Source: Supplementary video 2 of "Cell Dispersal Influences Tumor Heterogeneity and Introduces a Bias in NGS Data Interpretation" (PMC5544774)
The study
The authors grow human melanoma cell lines in culture, follow their movement by video microscopy, and ask whether cell movement affects the cell composition measured by sequencing samples from different places in the dish. In their ring assay, one line is plated inside a silicone ring and left overnight to attach; the ring is removed and a second line is plated over the whole dish.

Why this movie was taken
It is the fluorescence time-lapse of the two labelled lines, A375 (free cytoplasmic GFP, green) and Mel-Juso (a red fluorescent protein, red), cultured together. The paper does not say which line was inside the ring; the denser red cells at the left of the first frame suggest Mel-Juso, but this is unsure. Single panel, 10x objective, images every 10 min according to the methods; printed clock 0 to 49 h. Scale bar 100 µm. Thin red lines drawn over later frames appear to be tracks of individual cells, not structures; the paper does not say which cells they follow.

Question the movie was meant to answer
How do cells of the two lines move over time, and does their arrangement relative to each other change?

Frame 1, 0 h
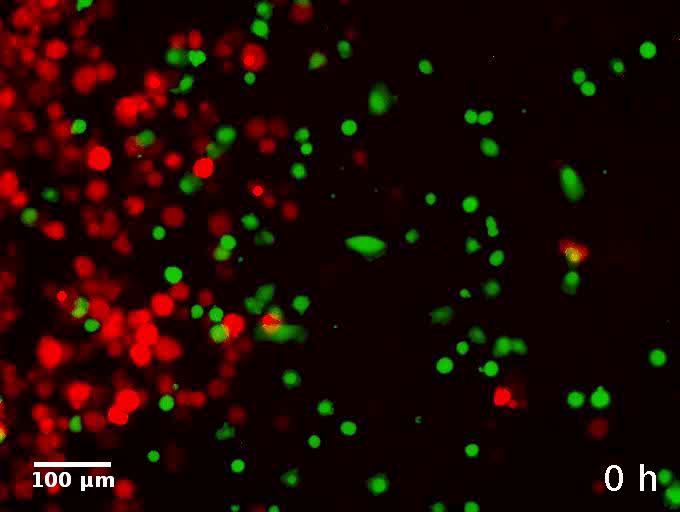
Two human melanoma lines share one dish, each marked by a protein that reports identity rather than activity: A375 cells carry free cytoplasmic GFP, and Mel-Juso cells a red fluorescent protein. On plastic, melanoma cells generally settle as spheres, grip the substrate through integrins, flatten, then crawl by pushing actin protrusions forward and pulling the rear up with myosin. They also divide, so a population can spread by migration, by growth or by both. The experiment asks whether these processes rearrange the two lines, mixing them or keeping them apart.

At the start the lines are unevenly distributed. Mel-Juso cells form a crowded zone on one side that thins into a ragged edge, with only a few beyond it, whereas A375 cells are scattered across the open substrate and also among the Mel-Juso. This fits Mel-Juso inside the ring and A375 seeded over everything, though that remains an inference. Most A375 cells are compact and round, about 20 µm across, so they have probably just landed; a few are already elongated to about 50 µm. Many Mel-Juso cells also look rounded, but blur limits judgement of their spreading. Where both labels coincide, cells are probably touching or overlapping rather than fused.

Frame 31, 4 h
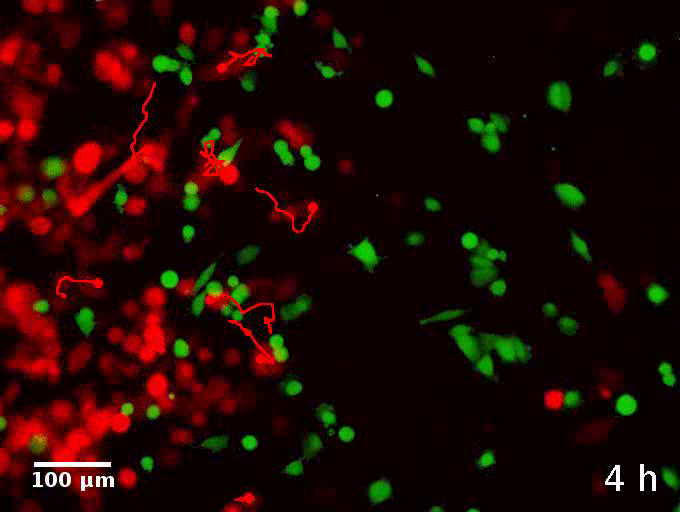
Both lines are now gripping the substrate and crawling, but their overall arrangement has barely changed. Many A375 cells have gone from rounded to spindle-shaped or angular, as expected when integrin adhesions let actin push out protrusions, although others remain round. Beyond the Mel-Juso edge, scattered A375 cells have gathered into clusters, most of this within the first two hours. Chance collisions followed by adhesion could explain part of that, but A375 are also dividing: about six round A375 cells each become two equal lobes between one image and the next, the first within the opening hour. Several of these pairs soon close up into one outline, perhaps as sister cells press together or overlap.

Tracked Mel-Juso cells move without a shared direction. One travels about 100 µm early and then slows, while another circles in place beside A375 neighbours, so the crowded zone's edge hardly advances. Late on, Mel-Juso material inside the crowd stretches to about 140 µm, either one elongating cell or several in line. Among the few outlying cells, one Mel-Juso has separated from the A375 cell it overlapped at the start, supporting contact there rather than fusion.

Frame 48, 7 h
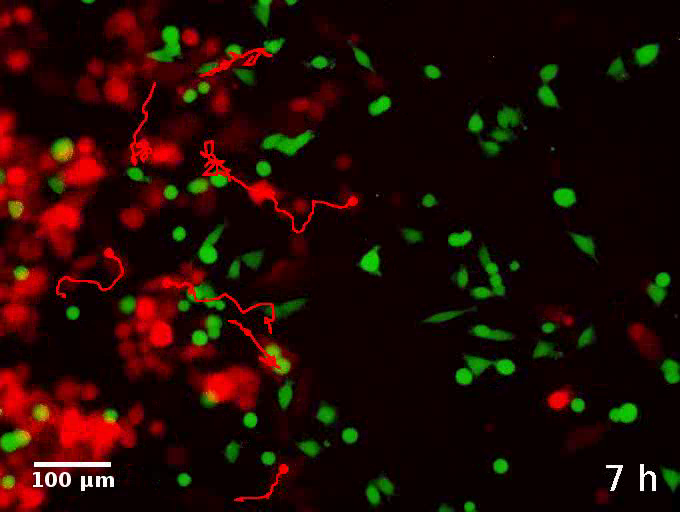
Mel-Juso cells are pulling together into denser islands, while A375 clusters on the open substrate loosen. Within the Mel-Juso zone, loosely scattered cells compact over about three hours into rounded groups, leaving cleared gaps where A375 cells remain. Cell-cell adhesion plus actomyosin contraction could do this, though chance encounters may contribute and blur hides the contacts. The long Mel-Juso structure persists until about 6 h, then shortens into a compact mass, consistent with retraction.

The A375 clusters separate into spindle-shaped and rounded cells, so their earlier adhesion was probably weak and reversible. A375 division continues: beyond the crowd's edge a lone round cell becomes two elongated lobes within a single 10-minute interval at about 6 h, too fast for two cells meeting, and the lobes stay paired.

The Mel-Juso cell that circled beside A375 neighbours leaves, moving about 50 µm outward, and two other tracked cells also move 50–60 µm outward. A fourth heads roughly 60 µm back toward the crowd. Such differing paths suggest individual wandering rather than a collective advance.

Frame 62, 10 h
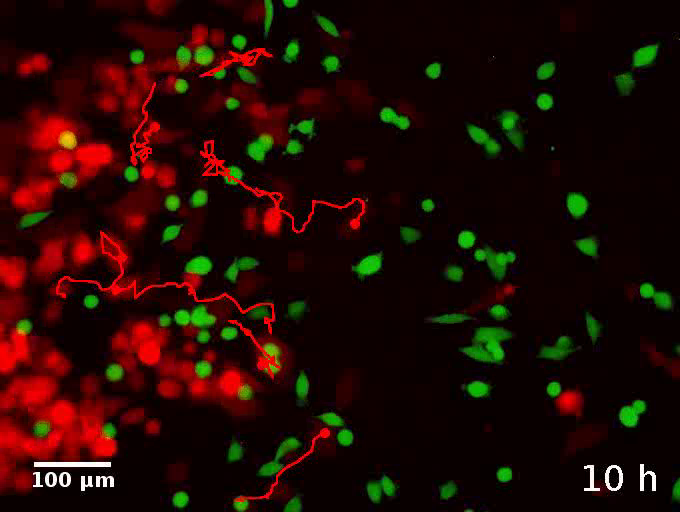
The Mel-Juso islands prove reversible: some loosen into separate cells while others hold together, so adhesion within them is probably in balance with each cell's own crawling. In the upper part of the crowd, a dense group spreads at about 8 h into dimmer, stretched cells, then resolves into scattered ones. A central island stays clustered, so the compaction I described at 7 h was not a steady trend.

Contacts between the lines are also brief. Near an isolated Mel-Juso cell on the open substrate, an A375 cell crosses over or under its neighbour around 8 h and emerges on the other side. An A375 cell that overlapped the loosening group also comes free and elongates. Both favour overlap over fusion.

Tracked Mel-Juso cells still move in opposite directions, one about 70 µm farther into the crowd and another about 70 µm outward, so individual motility blurs the boundary without advancing it. A375 cells regroup on the open substrate, again consistent with transient adhesion.

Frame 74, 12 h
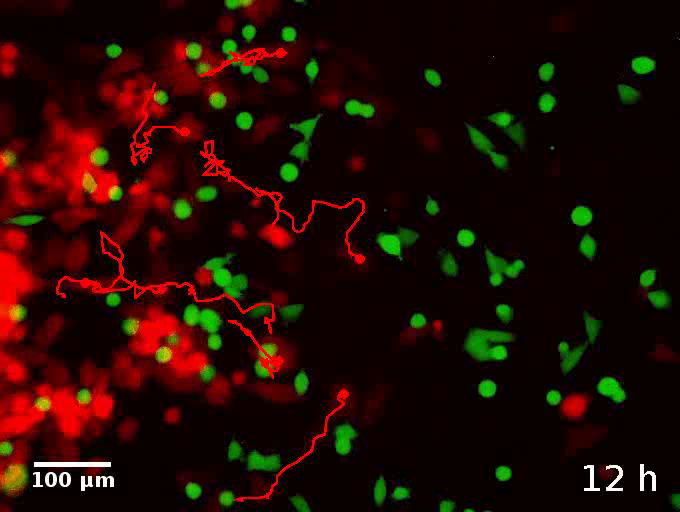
A375 cells now enter the Mel-Juso islands, so the lines mix locally even though the overall boundary holds. In the central island, one rounded A375 cell travels about 55 µm inward and stays overlapped, while others collect at the margin. Across the crowd, the share of A375 area lying over bright Mel-Juso rises from about 18% to about 30%. They could be riding over Mel-Juso or squeezing between them; this view cannot tell. Nearby Mel-Juso cells draw closer again, supporting reversible adhesion.

Some contacts outlast the brief ones I emphasised at 10 h: an A375–Mel-Juso overlap at the crowd's edge persists throughout.

Far out, two isolated A375 cells round up and each splits within one 10-minute interval, at about 10 and 11 h, blebbing as they do, a common sign of cytokinesis. Each pair then closes into one outline within about an hour. Sister cells lying together or a furrow that regressed would look alike without a nuclear label.

On the open substrate, an elongated Mel-Juso cell moves about 100 µm toward the crowd and shortens, as expected when myosin pulls in the rear. Two tracked Mel-Juso cells inside the crowd head in opposite directions, by about 65 and 40 µm, again favouring individual wandering.

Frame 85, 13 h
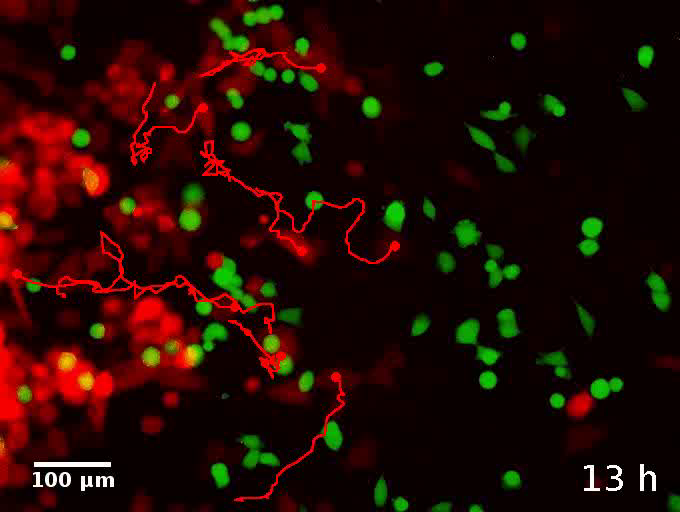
A375 cells are now leaving the Mel-Juso islands as well as entering them, so the local mixing I saw at 12 h works in both directions. At the central island, one A375 cell on the margin moves about 45 µm away, while another at the opposite margin comes to overlap it and others stay. Deeper in the crowd, a spindle-shaped A375 cell slides onto or under Mel-Juso. Another detaches from a bright Mel-Juso group, which loosens into rounded cells.

Mel-Juso can also create these overlaps: one cell first lies beside an elongated A375 neighbour, then draws across it.

Two tracked Mel-Juso cells between the islands part in opposite directions, about 90 µm inward and 90 µm outward, while others drift outward by 40–55 µm. The dense islands stay put, but the dim outer margin of the Mel-Juso population creeps outward by roughly 20–30 µm, so dispersal at the edge has begun without a collective front.

Small rounded A375 cells line up in the upper crowd; division or migration could assemble the same rows. At the crowd's lower edge one A375 clearly divides at about 13 h, rounding up and splitting with blebs between two images.

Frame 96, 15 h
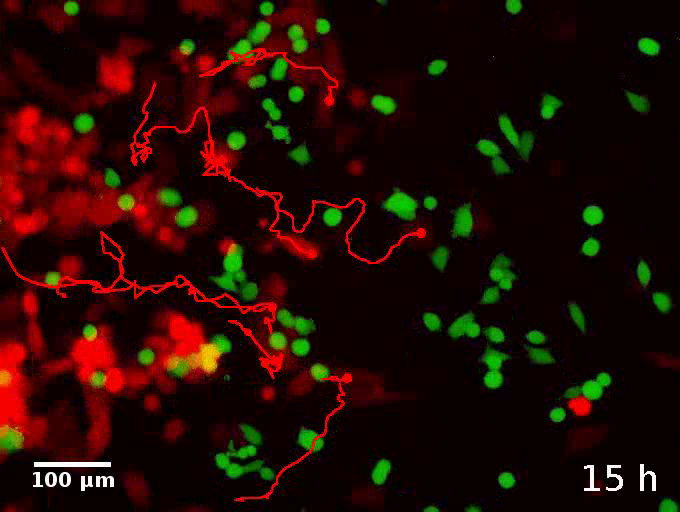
Mel-Juso and A375 cells keep exchanging places inside the islands. In the lower crowd, an A375 cell that overlapped a Mel-Juso group moves about 50 µm to its upper margin and a second emerges at the opposite side, while the Mel-Juso tighten into a narrower mass. At the central island, A375 overlap instead increases along the outer margin.

Higher in the crowd, an A375 cell slips off a bright, compact Mel-Juso neighbour by about 15 h, ending an overlap of roughly two and a half hours, so even a sustained contact is reversible. That Mel-Juso cell then broadens and dims, probably flattening as it renews adhesion; respreading after division is possible, but I see no daughter pair.

Tracked Mel-Juso cells still diverge: one exits the view through the crowd, while others move outward by roughly 40–60 µm, and the dim outer margin of the Mel-Juso population keeps creeping outward. On the open substrate, the isolated Mel-Juso cell rounds up among persistent A375 neighbours.

The lowest A375 cluster shows more small cells, consistent with division or cells separating.

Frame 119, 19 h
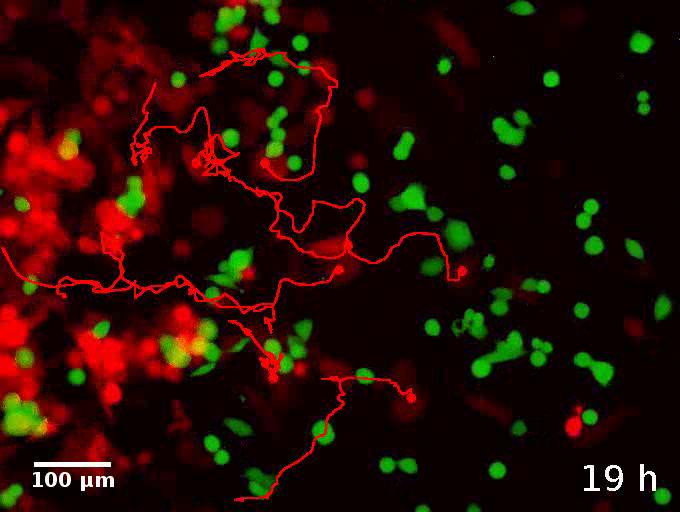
A375 cells are dividing steadily as well as exchanging places with Mel-Juso. Five isolated round A375 cells split into two equal lobes between successive images, at about 17 (two cells), 18.5, 19 and 19.5 h, some blebbing as they part. On the open substrate one round cell divides at 17 h and its two halves stay as a touching pair to the end of this interval. This fits mitotic rounding, in which cells loosen their adhesions and stiffen their cortex before splitting (PMC3763371). At the lower margin an elongated A375 body also becomes two lobes and then a separate pair, although it never rounds fully.

Inside the Mel-Juso zone, scattered A375 cells gather within about two hours into a cluster overlapping a condensing Mel-Juso group. At the central island, A375 cells remain overlapped while others stretch along the outer margin. Nearly half the A375 area in the crowd now lies over bright Mel-Juso, about 1.8 times what chance placement would give, so mixing is building up.

Four tracked Mel-Juso cells move outward by roughly 50–100 µm, while another curves about 115 µm inward and two stay nearly in place. This outward dispersal adds dim cells beyond the crowd, but the dense islands do not advance with them.

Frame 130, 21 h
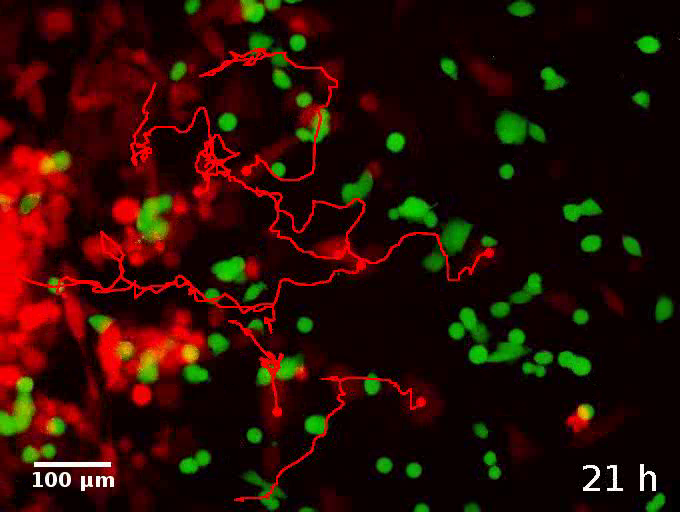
Mel-Juso cells are consolidating their islands again, drawing A375 cells in with them. At the central island two separate Mel-Juso groups join into one band, and a round A375 cell moves about 70 µm from the gap below to overlap it, while other A375 cells become dispersed along it. Adhesion with contraction could do this, though the neighbouring island instead loosens into rounded Mel-Juso cells around its A375 cluster. Between the band and the deeper crowd, a Mel-Juso cell stretches into a spindle, probably crawling or under tension.

A375 division is unmistakable in places. A lone round cell at the lower margin splits within one 10-minute interval at 21 h into two equal, blebbing cells; another splits at about 20 h in the upper crowd. The pair I saw separating earlier at the lower margin moves farther apart. Sister cells can also close up again: a pair that formed near the far side at 19.5 h becomes one round outline and then starts to spread. A two-lobed shape alone is therefore weak evidence, but a round cell that becomes two equal lobes in one step is strong.

Several tracked Mel-Juso cells still move outward, by roughly 30–45 µm, while one turns back.

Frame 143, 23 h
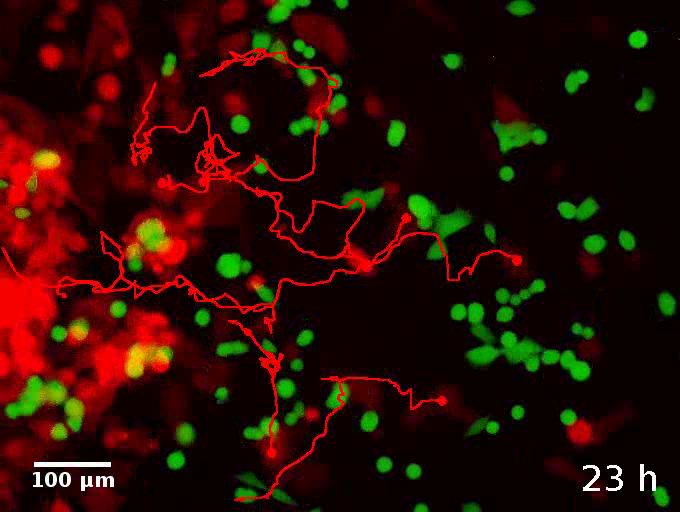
Mel-Juso and A375 cells are tightening into shared clumps, yet cells can still leave. In the central island, A375 cells that were strung along the Mel-Juso band gather into one overlapped group as the band narrows. One A375 cell instead moves about 65 µm toward the deeper crowd and ends still overlapping Mel-Juso signal, so it may have left with a partner or met one on the way. The neighbouring island, loose at 21 h, condenses around its A375 cluster, again fitting reversible adhesion plus contraction.

On the open substrate, the A375 cell overlapping the isolated Mel-Juso slides to its edge while that Mel-Juso rounds up. In the upper crowd, several flat Mel-Juso cells also become round and bright, by retraction or mitotic entry.

A375 division peaks here: about five round A375 cells, at the crowd's edge and beyond it, each split into two equal lobes between successive images from about 22 to 23 h. One pair on the open substrate stays distinct, while another soon closes up again.

Four tracked Mel-Juso cells travel roughly 30–85 µm away from the crowd, but others turn inward, so dispersal remains individual.

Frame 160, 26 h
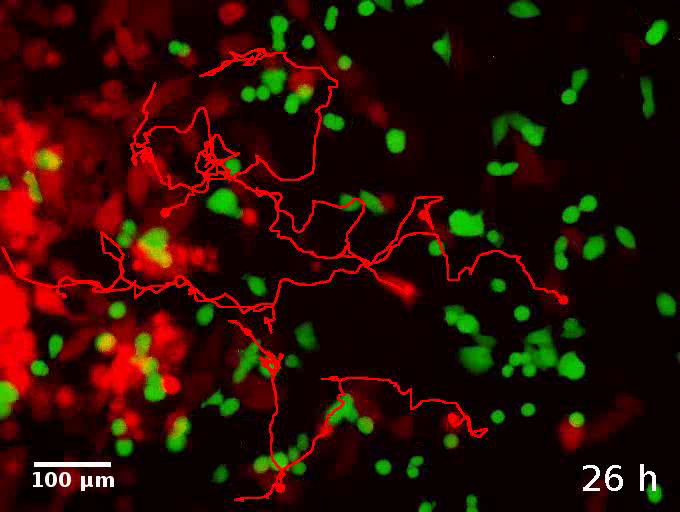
Mel-Juso and A375 cells are loosening the shared clumps they tightened by 23 h, so those contacts were again reversible. In the central island, the gathered A375 cells pull out into a chain reaching the lower margin, while the Mel-Juso mass becomes patchier. The neighbouring island keeps its A375 core, but Mel-Juso cells string out from its outer side. Below, a loose A375 cluster compacts, then breaks up.

A mixed pair also relocates: a large rounded A375 body and its small Mel-Juso neighbour end higher up, still close. The A375 body makes about 80 µm of this within a single 10-minute interval at about 25 h while its neighbours stay still. Crawling cannot do that, so it was probably barely attached and was carried. On the open substrate, an A375 cell slides back over the isolated Mel-Juso, and at the lower margin another round A375 divides at 25 h.

One tracked Mel-Juso advances about 80 µm outward; another goes 60 µm with a broad front and tapered rear, as expected of polarised crawling. Two others turn back and two head inward. Each cell wanders on its own, yet the population has spread: the dim outer margin of the Mel-Juso population now lies about 115 µm beyond its position in the first hours.

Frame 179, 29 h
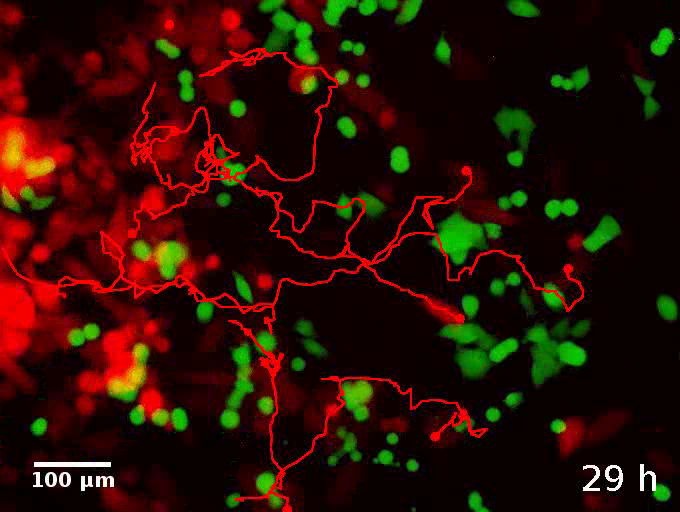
Mel-Juso and A375 cells tighten their shared clumps again, reversing the loosening at 26 h. In the central island, A375 cells from the upper chain and one rounded A375 cell from the inner flank draw into a single overlapped group late on, while others separate along the lower margin. In the neighbouring island an elongated A375 cell rounds up and joins the core. Adhesion with contraction still fits. Deeper in the crowd, more A375 signal overlaps a brightening Mel-Juso mass.

Between the central island and the crowd, two separate A375 cells meet and become an adjoining pair, so a pair by itself does not show division. At the lower margin, by contrast, one small A375 cell rounds up and splits in a single step at about 28 h.

On the open substrate, a compact A375 body spreads into a star shape about 65 µm wide, one flattening cell or several, and cells below broaden too.

The polarised Mel-Juso cell keeps its tapered rear and persists outward for about 80 µm, reaching A375 neighbours. Another travels roughly 80 µm, but one loops round and two turn toward the crowd, so wandering remains individual.

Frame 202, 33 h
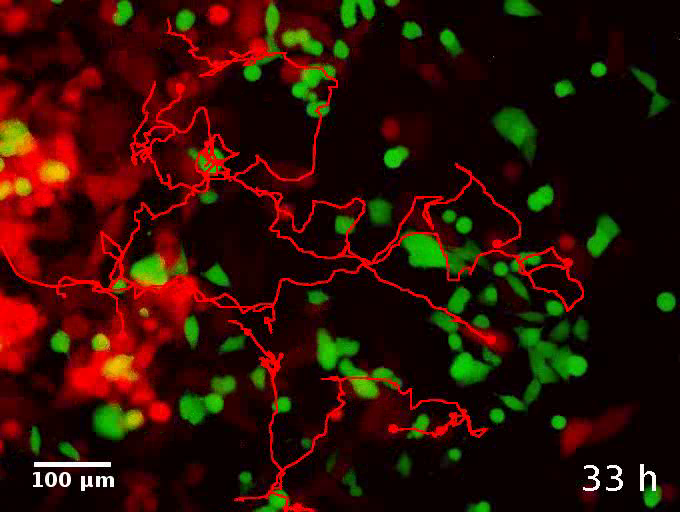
Mel-Juso and A375 cells again rearrange within shared islands rather than sorting out. In the central island, the A375 group I saw gather by 29 h breaks apart within about an hour: some cells re-form a compact overlapped cluster inside, others collect at the lower margin. The A375 pair that met beside this island also parts, one partner coming to overlap Mel-Juso. In the neighbouring island, the A375 core compacts while Mel-Juso brighten along its lower side, perhaps by gathering or rounding. One tracked Mel-Juso travels about 130 µm from there toward the central island, so islands can exchange cells.

On the open substrate, the A375 star separates into a compact mass and dimmer, probably flatter neighbours, supporting several cells rather than one. The lower A375 cluster opens into many small angular cells; separation and division may both contribute.

The polarised Mel-Juso cell advances only about 50 µm, slowing among A375 neighbours, perhaps through crowding. Another tracked cell loops back near its start and one moves 55 µm toward the crowd, so wandering persists.

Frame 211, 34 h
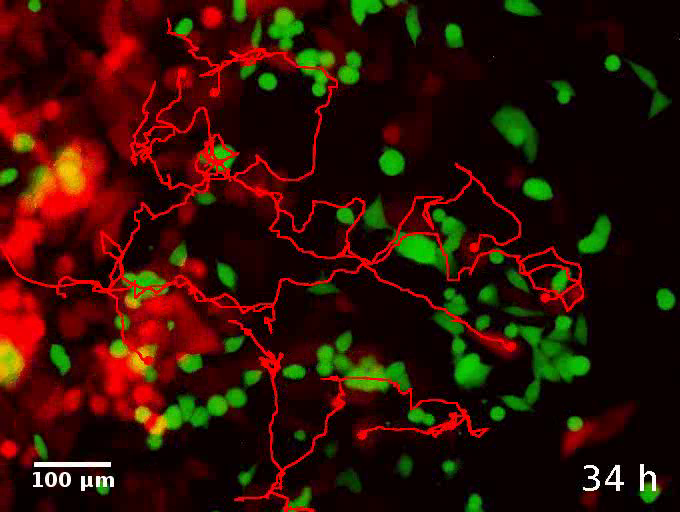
Mel-Juso and A375 cells rebuild their shared islands by swapping members. The tracked Mel-Juso cell that left the neighbouring island goes about 50 µm farther and comes to rest against the central island's overlapped A375 group, so the exchange suggested at 33 h now looks complete. Behind it, the bright Mel-Juso mass fans into a broad, dimmer sheet that bridges the gap between the two islands, probably by flattening as it renews adhesion, and the A375 core above it shifts toward the central island and loosens into lobes late on.

A large A375 body leaves the central island's lower margin within about half an hour and joins other rounded A375 cells in a row. Weak contacts along the crowd's edge could hold such a chain; guidance by unseen neighbours is a guess. Deeper in the crowd, separate overlapped A375 cells draw together.

Far out, a round A375 cell splits into two lobes in one step at about 34 h and then closes into a single rounded outline within the hour. Sister cells pressed together, or a furrow that regressed, would look the same; returning to one outline does not rule division out.

The polarised Mel-Juso cell creeps only about 25 µm, still consistent with crowding; another doubles back about 55 µm and one goes 40 µm crowdward.

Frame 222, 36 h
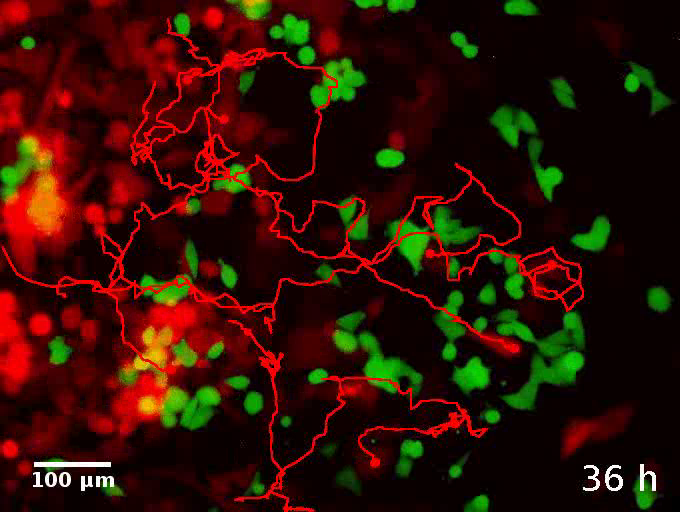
Mel-Juso and A375 cells draw further into shared clumps as the neighbouring island closes on the central one. The broad, dim Mel-Juso sheet between them pulls back from about 35 h, leaving brighter, rounder Mel-Juso cells. Retraction by actomyosin is the likely cause, so its flattening was temporary. A small A375 cell leaves the neighbouring island's core and travels about 50 µm to the central overlapped group, so A375 cells too can pass between islands. The A375 row beneath stays joined until about 36 h, then breaks into a clump and loose cells, supporting weak contacts.

A375 cells at the upper crowd edge also gather late into a tight cluster. On the open substrate, the round A375 cell that sat on the isolated Mel-Juso disappears within one 10-minute interval at about 36 h, so it was probably only loosely attached and detached. The Mel-Juso beneath it keeps its spread, spindle shape. Far-out A375 outlines switch between oval and two-lobed, but those pairs already had two lobes by 34 h, so no new division is shown there.

The polarised Mel-Juso cell has nearly stalled among A375 neighbours, consistent with crowding, while another tracked cell moves about 60 µm crowdward.

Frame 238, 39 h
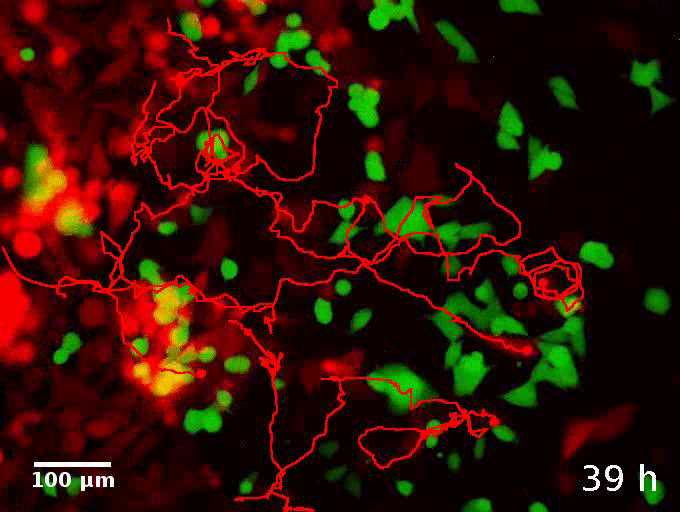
The neighbouring and central islands merge. The neighbouring island's A375 core, which had been moving down over the Mel-Juso bridge, comes to overlap Mel-Juso at the central island's upper margin by about 37 h and joins the A375 groups inside and below by about 38 h, giving one mixed column roughly 200 µm long. Adhesion with contraction could draw two such islands together; Mel-Juso spreading beneath or over the A375 could contribute as much as A375 crawling. The tracked Mel-Juso immigrant keeps moving, about 40 µm across the island, so its rest at 34 h was temporary.

In a separate mixed island, deeper in the upper crowd, an overlapped A375 mass pulls apart into two groups while a large Mel-Juso body rounds up below, through retraction or possibly mitotic entry. An angular A375 cell on the central island's inner flank turns two-lobed late, which remains ambiguous.

On the open substrate, one tracked Mel-Juso passes an A375 cluster and travels about 110 µm crowdward, whereas two others move roughly 50–70 µm outward. The polarised cell creeps about 20 µm, so wandering continues without a collective advance.

